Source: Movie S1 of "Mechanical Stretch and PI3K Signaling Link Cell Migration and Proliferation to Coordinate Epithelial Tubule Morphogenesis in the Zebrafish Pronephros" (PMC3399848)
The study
The authors film and stain the pronephros, the kidney of the zebrafish embryo and larva, and study how epithelial cell movement, cell shape and cell proliferation relate to each other as the tubule takes its form. They combine live imaging with surgical, genetic and drug treatments and a computer model.

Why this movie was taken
It is part of the basic description of the tubule; no drug, surgery or mutation is mentioned for it. The fish is a living, anaesthetised Tg(atp1a1a.4:GFP) transgenic, in which GFP marks kidney epithelium, shown here in greyscale. The view is the distal-most tubule, head to the left. Each frame is a flattened confocal stack, one every 30 min, between 2.5 and 3 days post-fertilisation (24 frames stated, 23 in the file). The double-headed arrow was added by the authors to mark one segment of the epithelium. The horizontal line and the spots outside the tubule are not explained in the caption. No scale bar or clock is visible in the frames supplied.

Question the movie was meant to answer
How do the cells of the distal-most tubule behave over about half a day, and what, if anything, happens to the marked segment?

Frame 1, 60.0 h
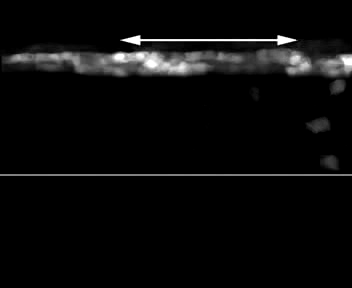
The pronephric tubule is a single-layered epithelium around a lumen, carrying filtrate from the glomerulus to the cloaca, where its distal end opens. Its cells recover salts using Na/K-ATPase, and the atp1a1a.4 promoter, from a gene for a subunit of that pump, drives GFP here. Earlier work showed that these cells migrate collectively toward the head while staying joined as an epithelium, that luminal fluid flow is needed for this, and that the proximal tubule becomes crowded and convoluted. Because the distal end is fixed at the cloaca, headward movement should put the distal cells under tension unless stretching, rearrangement or division supplies length. The movie tests this by following a marked segment for half a day.

At 60 h the distal tubule is already a continuous, nearly straight epithelial tube, with no convolution here. Its cells differ in GFP level: bright clusters near both ends of the marked segment flank dimmer cells and can serve as landmarks. That unevenness probably reflects variable transgene expression as well as tissue thickness in the flattened stack. The isolated GFP-positive cells outside the tubule could be skin ionocytes, which are also rich in Na/K-ATPase. One frame cannot reveal migration, stretch or division.

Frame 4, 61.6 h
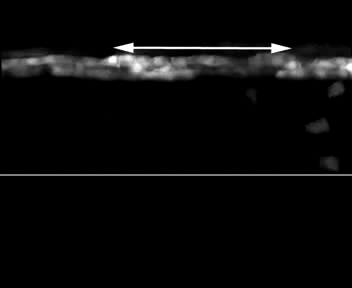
The distal tubule epithelium is moving toward the head as a connected sheet. Bright cells at both ends of the marked segment shift headward, while the isolated cells outside the tubule barely move along the body axis, so drift of the whole fish cannot explain most of it. The movement builds up over the frames and is small, at most about a tenth of the segment's length for cells within it.

The cells do not all advance equally. The epithelium just ahead of the segment travels about twice as far as the front bright cell and lengthens by a fifth or more, so stretch is already under way next to the segment. Within it, the head half shortens slightly as its brightest cell closes on the cell in front, while the dim stretch behind the bright cluster lengthens by roughly 5–10%. Neighbours probably change shape or slide while remaining joined, although a slight roll of the tube could mimic part of it in a flattened stack.

These local changes nearly cancel, so the segment's overall length has hardly changed. No division is recognisable. Pulling by cells nearer the head, active crawling on the basement membrane, or both could drive the movement; these frames cannot separate them.

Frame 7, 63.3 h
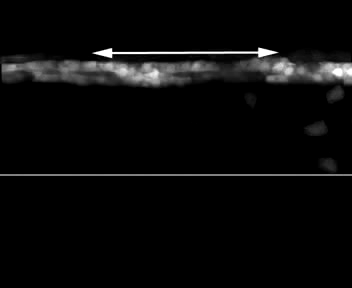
The distal tubule keeps moving headward as one epithelium, and the marked segment is now starting to lengthen. Its head-end cells advance farther than its tail-end cells, adding roughly 4% to its length, while the isolated cells outside the tubule barely shift along the body axis. The fastest step comes between 62.2 and 62.7 h.

The extension is uneven. Within the head half, spacing widens between the front bright cell, the next bright cell and the bright cluster behind it, whereas that cluster and the tail-end cells travel about equally. The earlier narrowing behind the front cell has therefore reversed. This fits tension transmitted through cell junctions from migrating neighbours nearer the head, with cells elongating or sliding past one another, but outlines are too blurred to choose.

The front cell dims markedly within about an hour, probably too quickly for stable GFP to decay; flattening, tube roll or a focus change could explain it. No division is recognisable.

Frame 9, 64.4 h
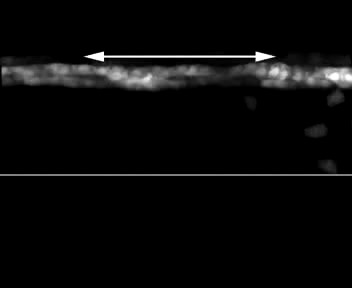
The distal tubule is still being drawn headward, and the movement is now clearly graded along the epithelium. Cells ahead of the marked segment travel farthest, those within it less, its tail-end cluster only about half as far as its front cells, and cells nearer the cloaca least. The isolated cells outside the tubule barely shift along the body axis. Such a gradient fits a tissue anchored distally and stretching under tension.

The segment gains roughly another 2–3%. Both ends advance faster after 63.8 h than before, but the front cells outrun the tail end in both half hours, so lengthening does not stop. Extension is now shared between the head half and the dim stretch behind the bright cluster, with slightly more in the dim stretch; different cells probably yield at different times.

A rounded cell beside the cluster advances faster than its brightest neighbour and nears the cell ahead. This suggests neighbours sliding past one another, though tube roll could mimic it. No division is recognisable.

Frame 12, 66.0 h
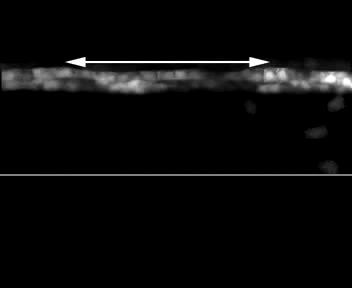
The marked segment is now stretching faster than before: it lengthens by about 6% in an hour and a half, with the largest gains in the first and last half hours and only about 1% between them, for a total of about a seventh since 60 h. Its head end travels about three times as far as its tail end, and the bright cells nearer the cloaca move less still. The isolated cells stay put along the body axis, so the epithelium itself is extending.

Extension now occurs in two places. The dim stretch in front of the tail-end cluster keeps widening, and in the last half hour the small front cell pulls away from the larger cell behind it. Strain is therefore spread over several cells rather than one weak point, probably by elongation and sliding under a headward pull that the distal anchorage resists.

The tube does not visibly thin, though a few per cent would escape detection. The tail-end pair looks more distinct, but both cells were already present. No division is recognisable, but GFP fills these cells and blurs their outlines, so a division supplying some of the length could go unseen.

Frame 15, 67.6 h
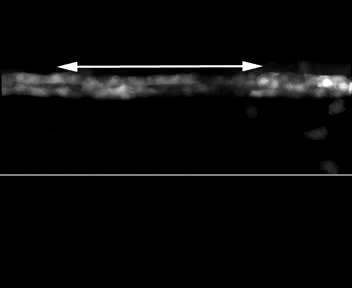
The marked segment keeps moving headward but largely stops lengthening: it gains perhaps 1–2% by 66.5 h, then holds, leaving the total near a sixth. Beneath that steady length, strain is being redistributed. The bright cells of the head half advance nearly twice as far as the tail-end cluster, stretching the epithelium between them. Meanwhile they close on the front cells: the whole segment slows after 66.5 h, but after 67.1 h the bright cells speed up again while the front cells remain slow, so the gap there narrows. The front cell's earlier separation was therefore temporary, not a lasting local stretch.

Cells ahead of the segment still outpace its front cells, and those nearer the cloaca move least, so the overall gradient persists. Strain passing between neighbours fits a viscoelastic sheet whose cells elongate, slide and partly relax under tension. In the stretching region one row forms a longer streak, possibly cell elongation, though brightening or tube roll could mimic it. The tubule also shifts sideways together with the nearest outside cell, while cells farther away shift less; roll of the fish or a change in body shape explains this better than simple drift. No division is recognisable.

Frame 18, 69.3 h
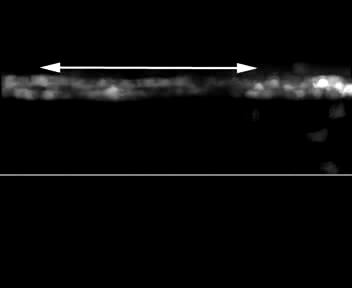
The marked segment has resumed stretching, gaining about 5%. The largest step, 2.5–3%, comes between 67.6 and 68.2 h and is followed by smaller ones, for a total of a little over a fifth since 60 h. Its head end advances about three times as far as its tail end, which pauses between 68.2 and 68.7 h. The cells nearest the cloaca move slightly less than the tail end and stop after 68.7 h, and the isolated cells do not travel headward.

The new length is divided about equally between two regions: the epithelium between the front cells and the bright cluster of the head half, which narrowed in the previous interval, and the dim stretch between that cluster and the tail end, which keeps widening. The front cells and those just ahead now move together with nearly constant spacing. This fits a pull from nearer the head passing through junctions to cells that yield in turn, probably by elongating or sliding.

After 68.7 h, one tail-end cell draws slightly away from its neighbour and shifts toward the tube's midline; this could be local rearrangement, but tube roll could mimic it. No division is recognisable, and the tube does not measurably thin.

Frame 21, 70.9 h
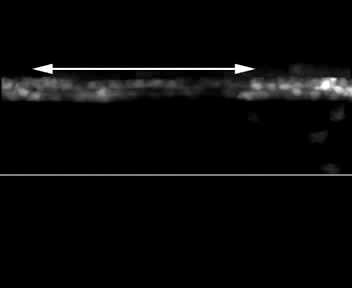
The distal tubule keeps stretching, though more slowly: the marked segment gains roughly 2–4%, mostly by 69.8 h, bringing the total to about a quarter since 60 h. The whole head half advances as a block, with its bright cluster and front cells keeping nearly constant spacing. Extension is therefore confined to the dim stretch ahead of the tail-end cells, where the epithelium probably yields by cell elongation or sliding.

The tail-end pair responds unequally. One cell barely advances, while its neighbour along the opposite side of the tube extends headward as a low wedge. This strengthens the case for local shape change or rearrangement, though tube roll remains possible. Cells nearest the cloaca make no headward progress, nor do the isolated cells outside, as expected if the distal end resists a pull from nearer the head.

Several front-half cells become more distinct, probably through focus or roll; no division is recognisable.

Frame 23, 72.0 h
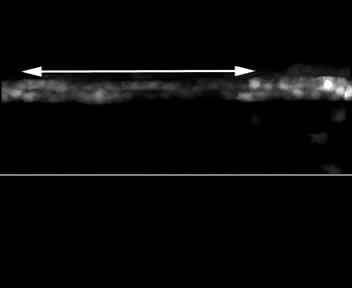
The marked segment stretches further as its head end is carried forward and the tissue behind lags. Its front cells advance at a similar pace in both half hours, about four to five times as far as the tail-end cells. Spacing between these landmarks grows about 2–3%; the authors' arrow lengthens nearer 5%. The total since 60 h is between a quarter and three tenths.

Extension is now shared between the epithelium linking the front cells to the head-half bright cluster and the dim stretch behind that cluster, so the block-like advance seen earlier was temporary. The leading front cell also looks longer along the tube, though blur or roll could account for it. Cells nearest the cloaca make no headward progress.

Over half a day, this distal epithelium has migrated and lengthened together, with most of the added length between the bright cluster and the tail end. Existing cells could supply it by elongating or rearranging, but blurred outlines could hide divisions. In the injured larval pronephros, stretch appears to trigger proliferation, which rose only 36–48 h after injury (PMC4092191), so a response could also fall after this film; testing it needs cell-cycle labelling.

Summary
The distal pronephric tubule is a junction-linked epithelial tube whose far end is fixed at the cloaca. Earlier work showed that pronephric cells migrate collectively toward the head and that luminal flow is needed for this. Here, the distal cells advance together without any visible break. By 61.6 h the epithelium just ahead of the marked segment has stretched by a fifth or more, while the segment itself has hardly changed length. The segment then lengthens unevenly: about 4% by 63.3 h, a seventh by 66.0 h, a pause to 67.6 h, a little over a fifth by 69.3 h, and between a quarter and three tenths by 72.0 h judged from cell landmarks (nearer a third by the authors' arrow). Its head end travels more than twice as far as its tail end, and cells nearest the cloaca stop advancing after about 69 h. Isolated cells outside the tubule hardly move along the body axis. This fits a headward pull resisted by distal anchorage, with cells elongating, rearranging or both. Force itself was not measured.

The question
The cells migrate headward as a continuous epithelium, and the marked segment stretches while it moves. The movie answers this clearly at tissue level: comparing 60.0, 66.0 and 72.0 h shows the segment lengthening as its head end outruns its tail end. The outside cells argue against drift along the body axis, and local landmarks support the authors' arrow. The tubule does shift sideways by more than its own width, and the outside cells follow unequally, so some roll or change of body shape is likely. The cellular cause is answered only partly. Blurred outlines, half-hour steps and roll prevent separating cell elongation from sliding. I recognised no division, but this is weak evidence: divisions marked by the authors in another movie of this tubule are barely recognisable at this resolution. The movie does not show whether stretch triggers proliferation, nor what generates the pull.

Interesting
1. Strain appears first ahead of the segment and then within it, where the head half alternately shortens and lengthens while the dim stretch behind its bright cluster widens through most of the film. That stretch supplies roughly four fifths of the net lengthening. Cells may yield in turn, with those behind the cluster relaxing least. Moderately sure; test with membrane labelling, faster imaging and laser cuts to measure recoil.

2. The tail-end cluster, compact at 60.0 h, is looser by 72.0 h, and its distance to the bright cells nearer the cloaca grows by roughly a third, similar to the dim stretch ahead of it. Strain therefore extends toward the anchorage, although rearrangement or undetected divisions may add cells there. Low to moderate confidence, because cell identities are uncertain; test with photoconverted single cells, nuclear tracking and EdU.

3. The segment loses well over half its brightness per unit length, more than its lengthening alone would predict, yet the tube does not measurably narrow. Cells nearer the cloaca keep their brightness, so uniform bleaching cannot be the only cause, while the outside cells also dim, which suggests depth changes as well. Cells could be flattening while tube diameter is maintained, perhaps by luminal pressure. Low confidence; test with a second stable fluorophore, cross-sections of wall and lumen, and blocked flow.

